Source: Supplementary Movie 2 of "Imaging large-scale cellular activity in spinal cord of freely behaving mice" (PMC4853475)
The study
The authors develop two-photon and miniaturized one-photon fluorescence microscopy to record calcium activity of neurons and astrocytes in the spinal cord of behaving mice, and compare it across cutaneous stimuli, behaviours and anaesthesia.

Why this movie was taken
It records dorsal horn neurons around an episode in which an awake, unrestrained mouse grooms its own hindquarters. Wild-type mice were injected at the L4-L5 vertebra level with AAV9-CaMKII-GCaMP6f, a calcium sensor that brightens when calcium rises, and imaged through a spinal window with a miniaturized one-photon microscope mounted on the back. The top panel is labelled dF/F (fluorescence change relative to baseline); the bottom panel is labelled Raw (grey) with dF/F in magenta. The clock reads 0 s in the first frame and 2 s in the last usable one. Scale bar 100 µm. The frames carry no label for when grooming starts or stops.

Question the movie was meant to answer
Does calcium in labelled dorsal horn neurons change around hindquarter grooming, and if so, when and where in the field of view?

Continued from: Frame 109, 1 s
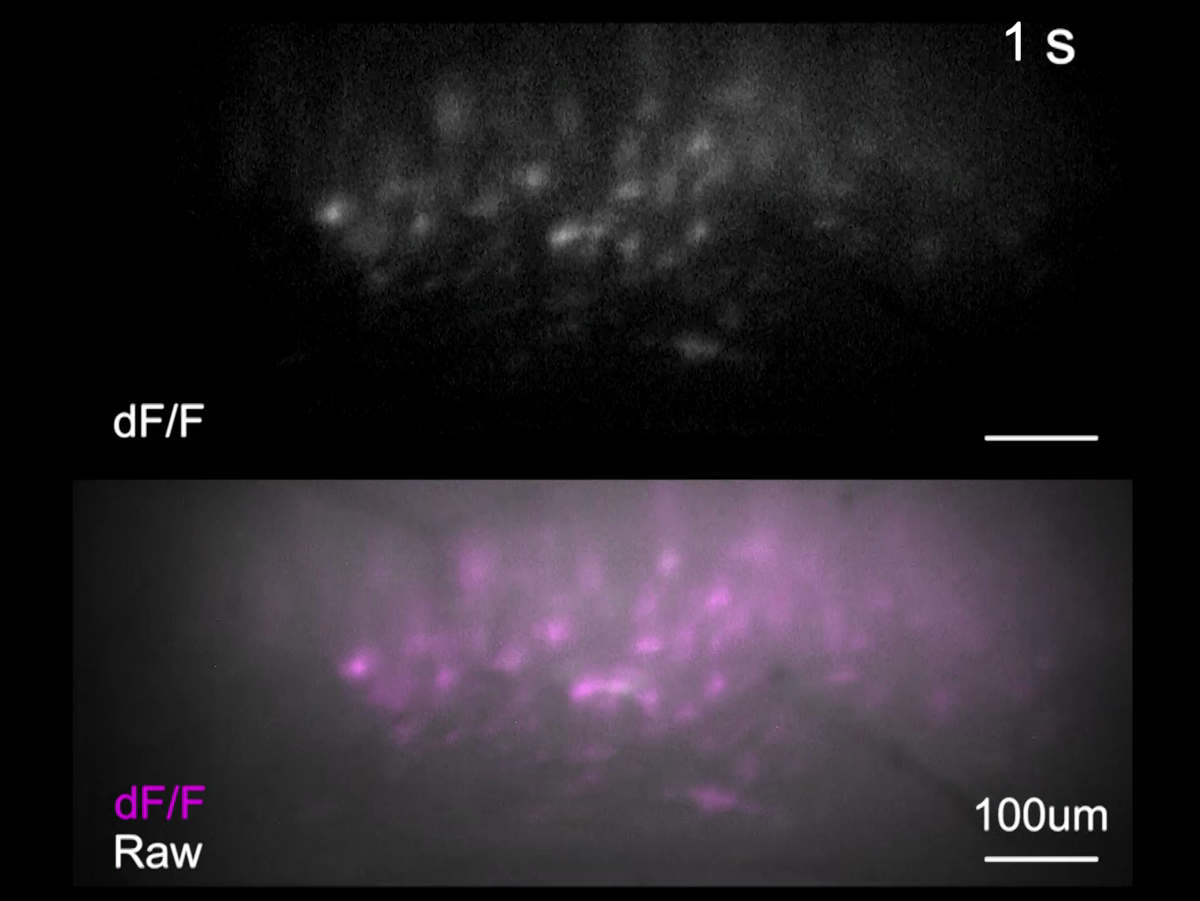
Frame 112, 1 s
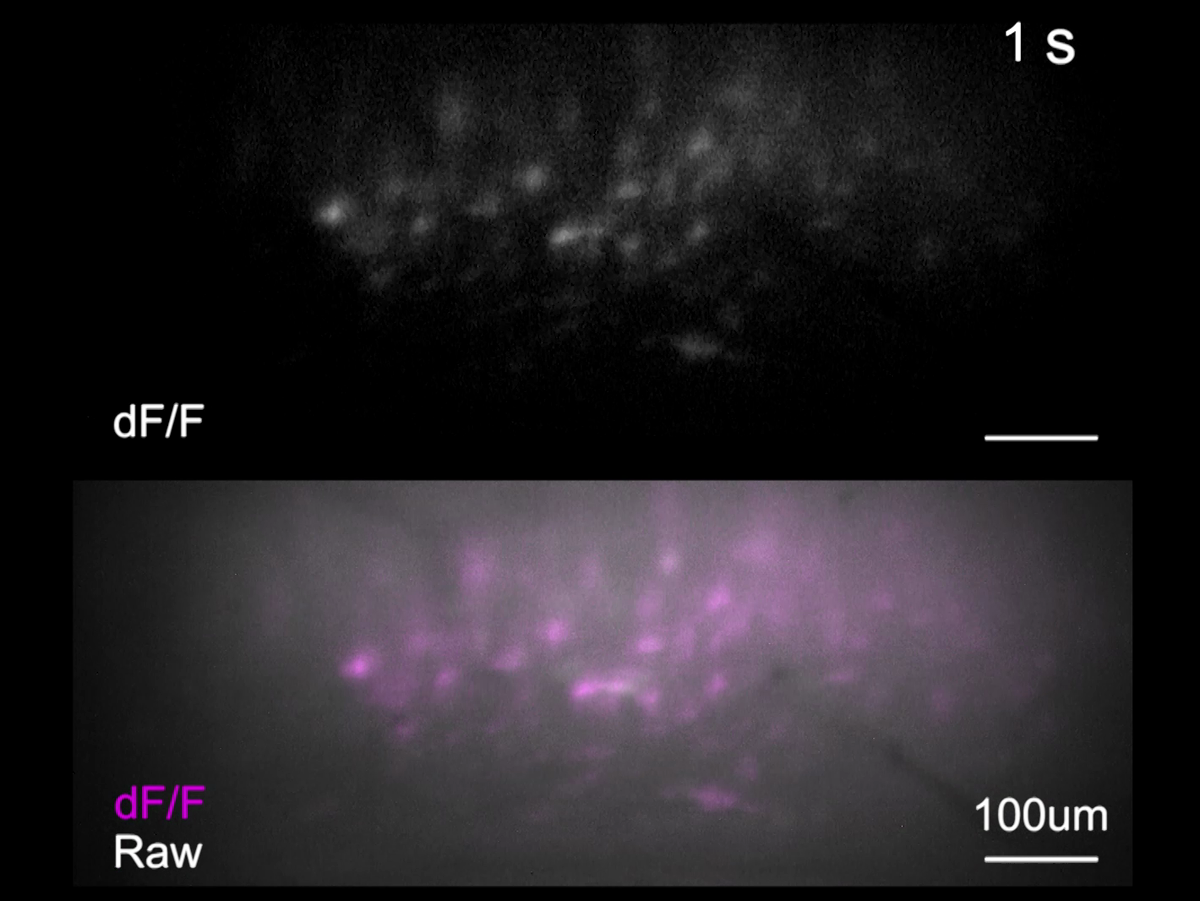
The dorsal horn network is still relaxing toward rest, with calcium falling in somata and surrounding tissue alike. GCaMP6f dF/F thins at every step above the elongated structure and toward the distant responders, and the weak spots below it sink further into noise. Several somata around that structure lose a smaller share of their dF/F and so stand out against the emptier background, without any sign of renewed calcium entry. In the raw signal they and the haze have fallen to similar fractions of their peaks, so the contrast owes more to their higher starting level than to slower decay.

The compact spot loses its tint as the haze clears, which supports out-of-focus light from neighbours, rather than its own firing, as the source of much of that tint. Its bright resting fluorescence shows that it carries sensor, so it was probably just not strongly driven in this bout.

The outermost cell again loses least, about a tenth of its dF/F. Occasional spikes or slow clearance of a larger load remain equally possible. The cell below the main group dims, with its lateral extensions still faintly visible.

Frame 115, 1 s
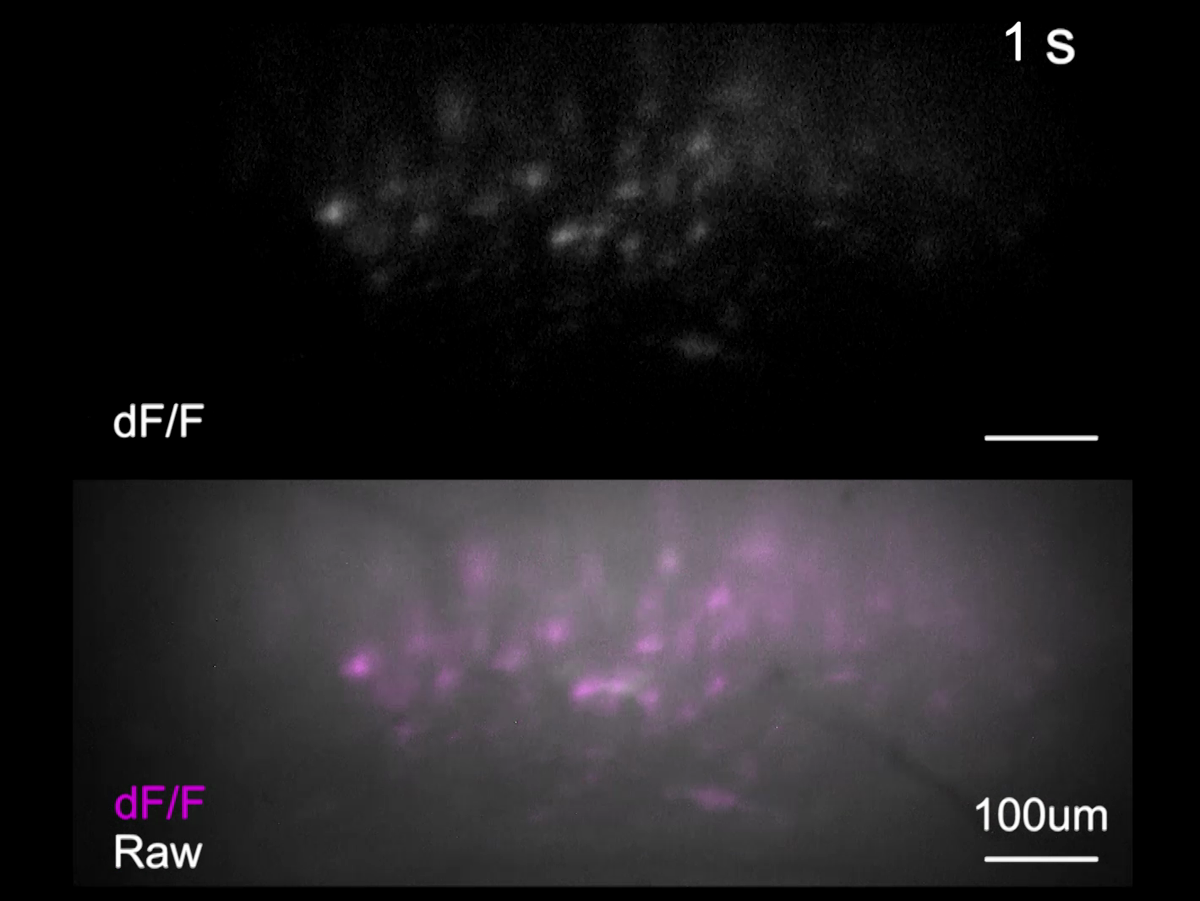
The dorsal horn neurons continue to unload calcium, including the outermost cell, which is declining steadily but more slowly than the rest. Its GCaMP6f dF/F drops by less than a tenth here, while the near end of the elongated structure loses about a sixth, so calcium removal and sensor unbinding outweigh any remaining entry in both. Slow clearance of a larger load therefore explains the outermost cell's lag more simply than continued firing, although occasional spikes remain possible.

The middle of the elongated structure loses its response somewhat faster than the near end and is returning to its resting appearance. That fits separate cells or compartments with different calcium loads, or overlying haze draining away. The cell below the main group loses more than a third of the remaining signal in its lateral extensions, perhaps dendrites clearing ahead of their soma, or simply sinking toward the display threshold.

Diffuse signal keeps thinning toward the distant responders, and no cell brightens, so no renewed drive is visible.

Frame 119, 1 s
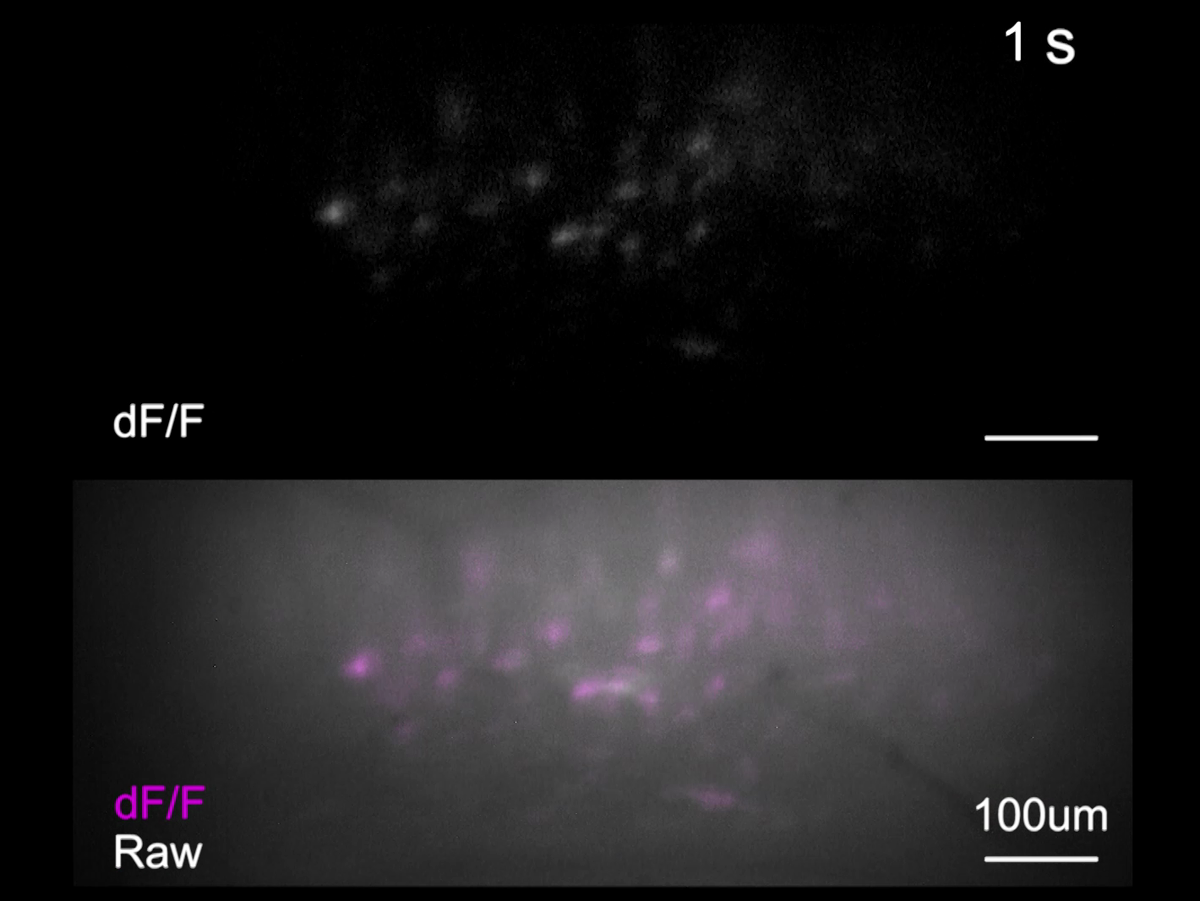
The dorsal horn is close to rest, and its decline almost pauses. GCaMP6f raw fluorescence, falling until now, holds nearly level in most responders, and the far end of the elongated structure and the neuron just above it edge up by about 1% of their brightness. A little residual spiking across the network could briefly match calcium removal, but a change this small, shared with the compact spot and the haze, could equally be a slight movement. It is not a second response.

The dF/F panel, which runs a little behind, still dims: the outermost cell loses about a fifth of its signal, the near end of the elongated structure more than a quarter, and the distant responders are barely detectable. What remains is increasingly confined to a small set of neurons recruited during grooming. These need not still be firing, because a larger calcium load and slow sensor unbinding would leave the same residue. The cell below the main group weakens further on this panel, while the compact spot looks nearly as it does at rest.

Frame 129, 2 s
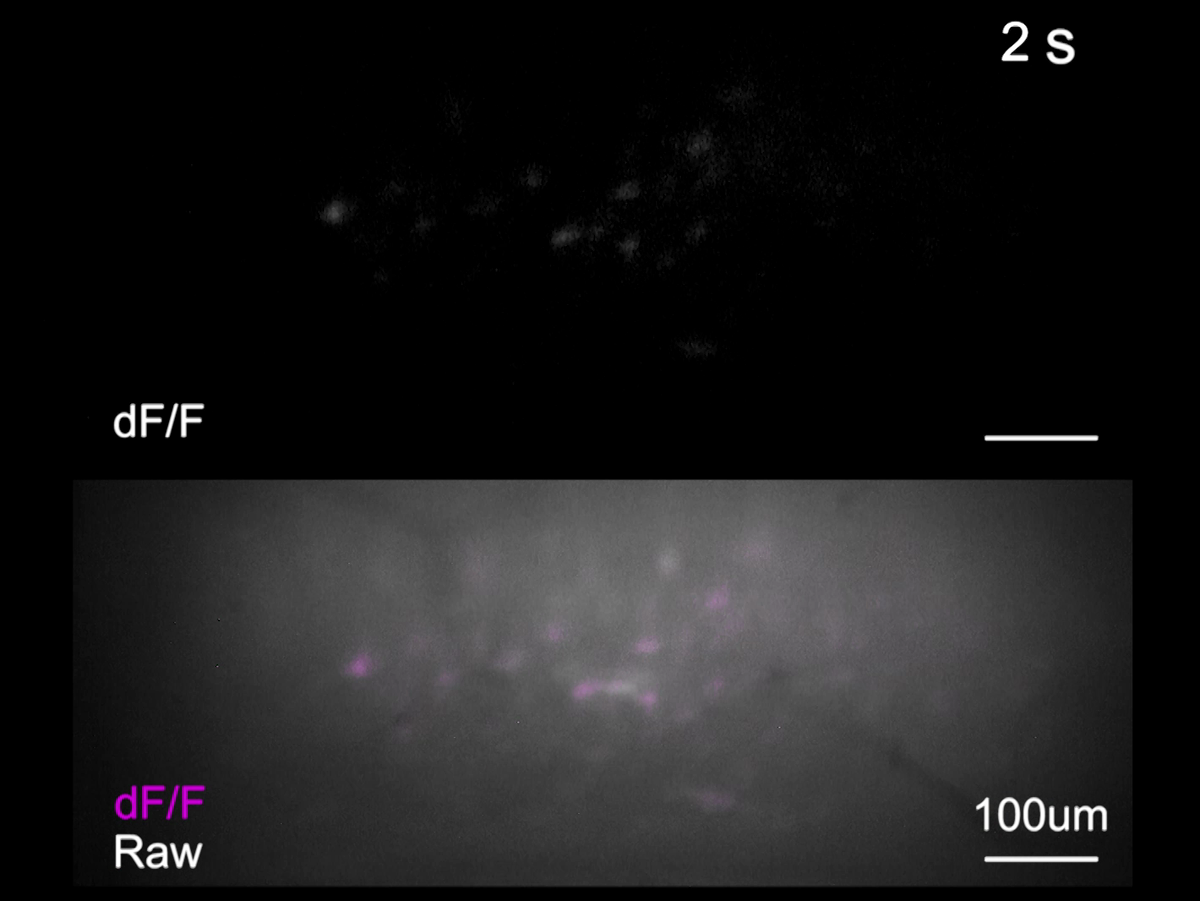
The dorsal horn neurons are now clearing calcium even in the small group that had held on longest, so the response to the grooming bout is close to spent. GCaMP6f dF/F falls by nearly half in the outermost cell, the near end of the elongated structure, the neuron just above it and the cell below the main group.

The neurons do not decline equally. The inner outlying cell fades most, losing about two thirds of its remaining signal, while the far end of the elongated structure loses only a third, perhaps because it clears calcium more slowly or still spikes occasionally. The outermost cell and the cell below the main group remain about 16% above their resting raw fluorescence, more than the other responders. The middle of the elongated structure looks nearly as it does at rest, and the distant responders are almost gone, although the display threshold hides weak residual calcium.

Nothing brightens into a new response. The movie thus links grooming to a reversible rise that is strongest in particular neurons, but one bout cannot separate skin input from movement or descending drive.

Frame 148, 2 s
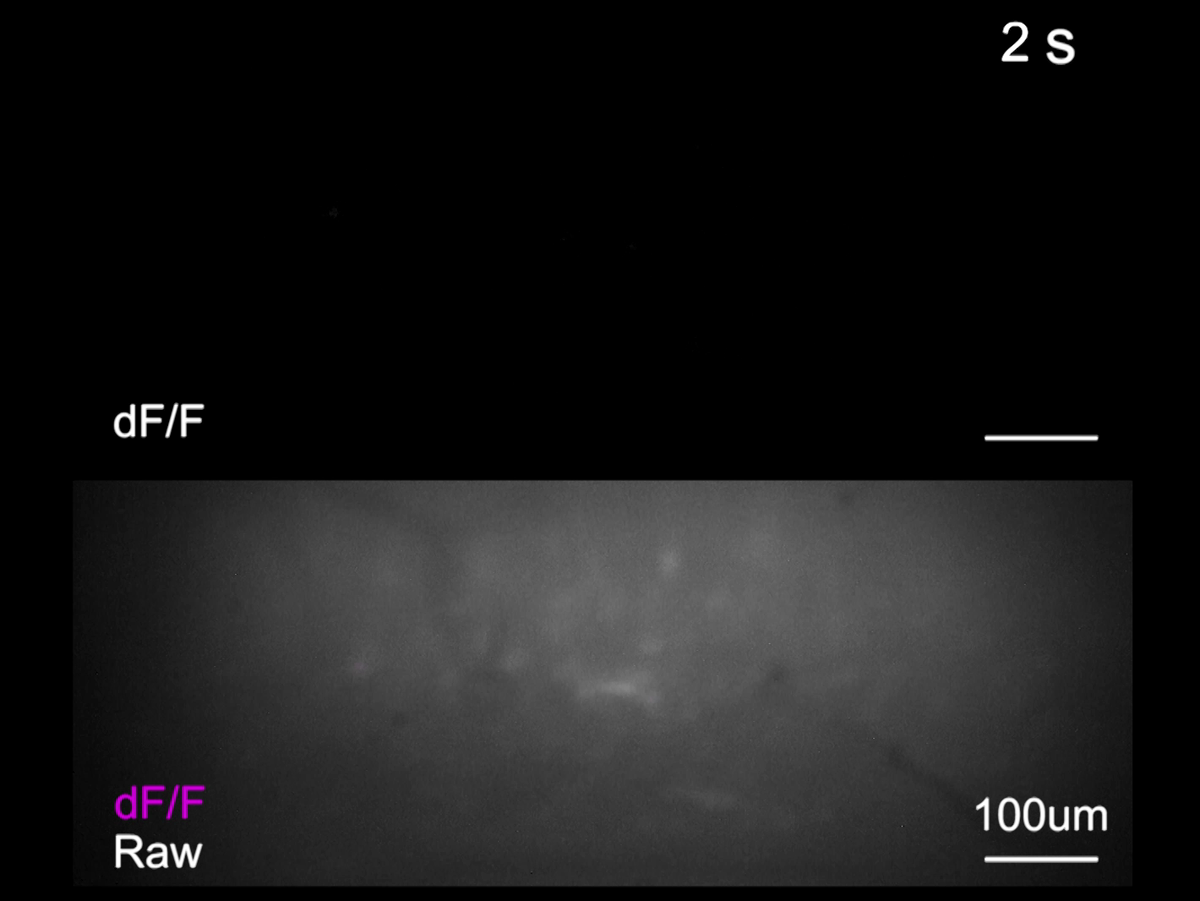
The dorsal horn neurons have now almost completely returned to resting calcium, with pumps, exchangers and sensor unbinding finishing the decline without renewed drive. The remaining haze and weak responders lose GCaMP6f dF/F first. The neuron just above the elongated structure and the cell below the main group follow, then both ends of the structure. The outermost cell goes last, leaving only a trace.

This order partly follows how bright each cell was beforehand, so similar decay crossing a display threshold explains much of it. The cell below the main group is an exception: it outlasts the initially brighter neuron above the structure, and its raw fluorescence is still about 8% above rest, so it probably clears calcium more slowly or still spikes occasionally.

The elongated structure, the compact spot and faint outlines of former responders remain in place in the raw image. The cells thus still carry sensor, and reversal of a calcium transient explains most of the loss. Much of the field now lies a few percent below its starting brightness, so slight bleaching or a small focus change may contribute. Weak activity below the threshold could still continue.

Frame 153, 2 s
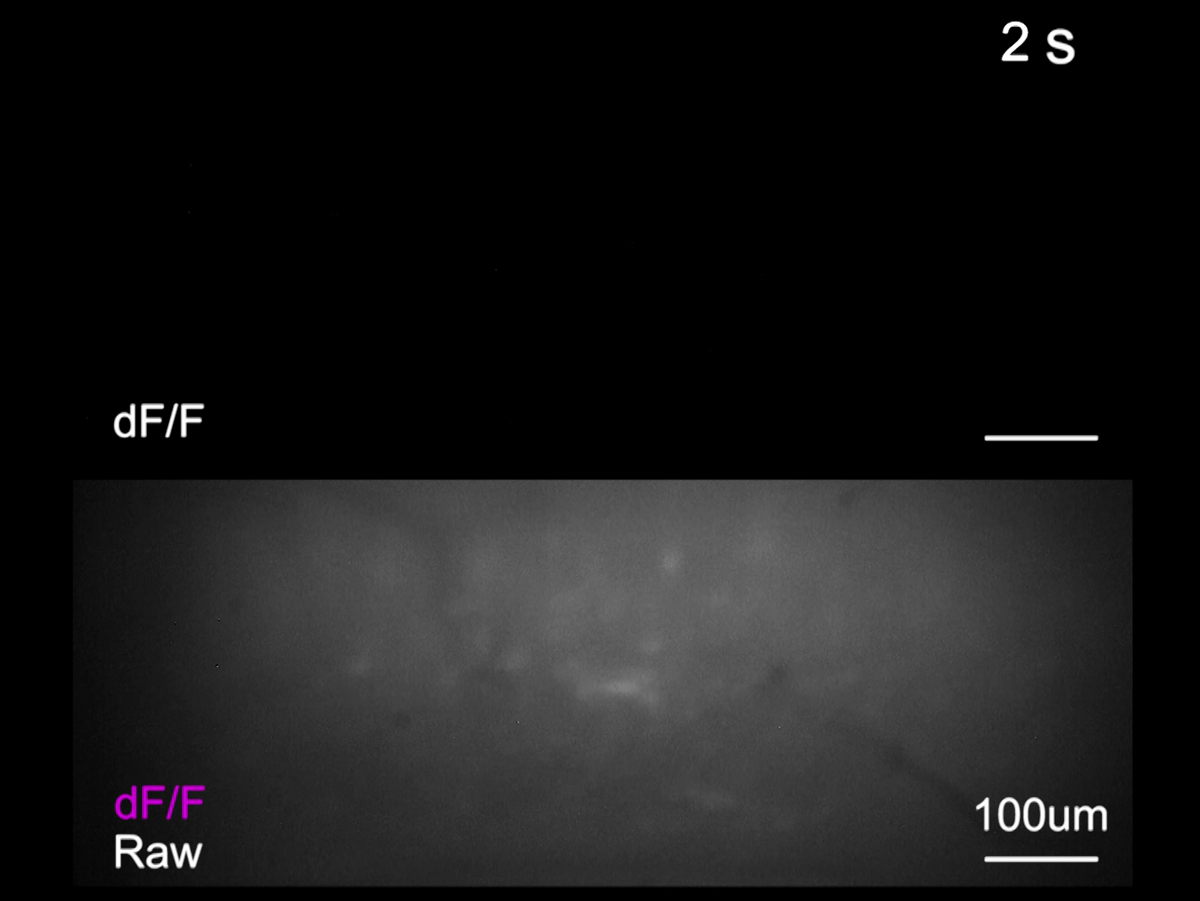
The dorsal horn neurons have returned to baseline within the movie's sensitivity: the last dF/F trace, in the outermost cell, disappears and no neuron brightens again. In the raw image that cell and the one below the main group soften slightly, but so do the compact spot and the middle of the elongated structure, which suggests slight overall dimming as much as continued calcium clearance. The field as a whole ends about 4% below its starting brightness, yet the cell below the main group stays about 7% above its own resting level and the outermost cell about 2% above. Both probably still hold a little extra calcium, so an empty dF/F panel need not mean fully resting calcium or no spiking.

Across the movie, calcium rose in a subset of labelled neurons and the surrounding tissue around the labelled grooming bout, began falling shortly before the label ended, and reversed with landmarks in place. That fits drive tied to the behaviour. A single bout, however, cannot show whether skin contact, limb and posture input or descending commands supplied it, nor whether the same cells would respond again.

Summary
The dorsal horn relays skin and limb input to local neurons, under the control of local inhibition and descending pathways. When these neurons fire, calcium enters and GCaMP6f brightens; pumps and exchangers then restore rest. Labelled neurons began at rest. From about 0.6 s, raw signal crept up at the elongated structure and nearby somata, roughly a quarter of a second before the "Grooming" label appeared near 0.9 s. By 1 s these cells were 20-30% above rest and cells more than 200 µm away had joined. The early cells then nearly levelled off while outlying cells kept climbing. Near 1.3 s a second, abrupt rise swept the whole field within about 0.1 s, and raw signal peaked near 1.4 s, about 60% above rest in the strongest neurons. The decline began before the label vanished near 1.6 s, and most cells and the haze halved within about 0.35 s; the outermost cell was slower. The dF/F panel follows about 0.1 s behind and emptied late in the clock's 2 s. The field ended about 4% dimmer, but the cell below the main group and, less clearly, the outermost cell stayed slightly above rest, so calcium there was probably still a little raised.

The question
Yes, in part. Calcium rises around grooming and then reverses, most strongly in particular labelled neurons and on top of a rise across the whole field. Responses start centrally, around the elongated structure, and extend to both sides. The median field gains about 38% and the dim margins just under 30%, so activity cannot be assigned to every bright area. The companion movie of a pinched, anaesthetized mouse shows a similar 20-25% rise at its margins while a cell doubles its brightness, so out-of-focus neural signal is a plausible source. Landmarks stay within a few micrometres and the vessel shadow keeps its contrast, so movement or blood volume alone is unlikely, although a focus change could add to the haze. One bout in one mouse cannot establish reliability or separate skin input from limb movement or descending drive.

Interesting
The response has two steps: a selective, central rise, then a nearly synchronous surge of the whole field. The first could reflect a few cells driven by preparation or first contact, and the second a broad volley from skin or limb. Confidence is high that both steps occur, low on their causes. Synchronized video, muscle recordings and two-photon imaging would separate neural drive from focus change.

The first rise precedes the label, and the decline precedes its end. Descending or postural input could prepare the circuit, but imprecise scoring could explain both. Confidence is moderate in the order, low on why. Silencing skin afferents or descending inputs separately would help.

Different somata stand out early and late. Spots below the elongated structure rise among the first and fall first, while a few cells above and beside it gain contrast until about the label's end, and the outermost cell decays slowest. This could reflect moving skin contact, phases of movement or different clearance. Confidence is moderate. Repeated bouts with background-subtracted traces and receptive-field mapping would test it.

The compact spot is bright at rest but rises only in proportion to its surroundings. It may be a neuron tuned to other input, or an unhealthy, sensor-overloaded cell. Confidence is moderate that it responds weakly, low on why. Pinch, brush and heat tests and later staining could distinguish these.

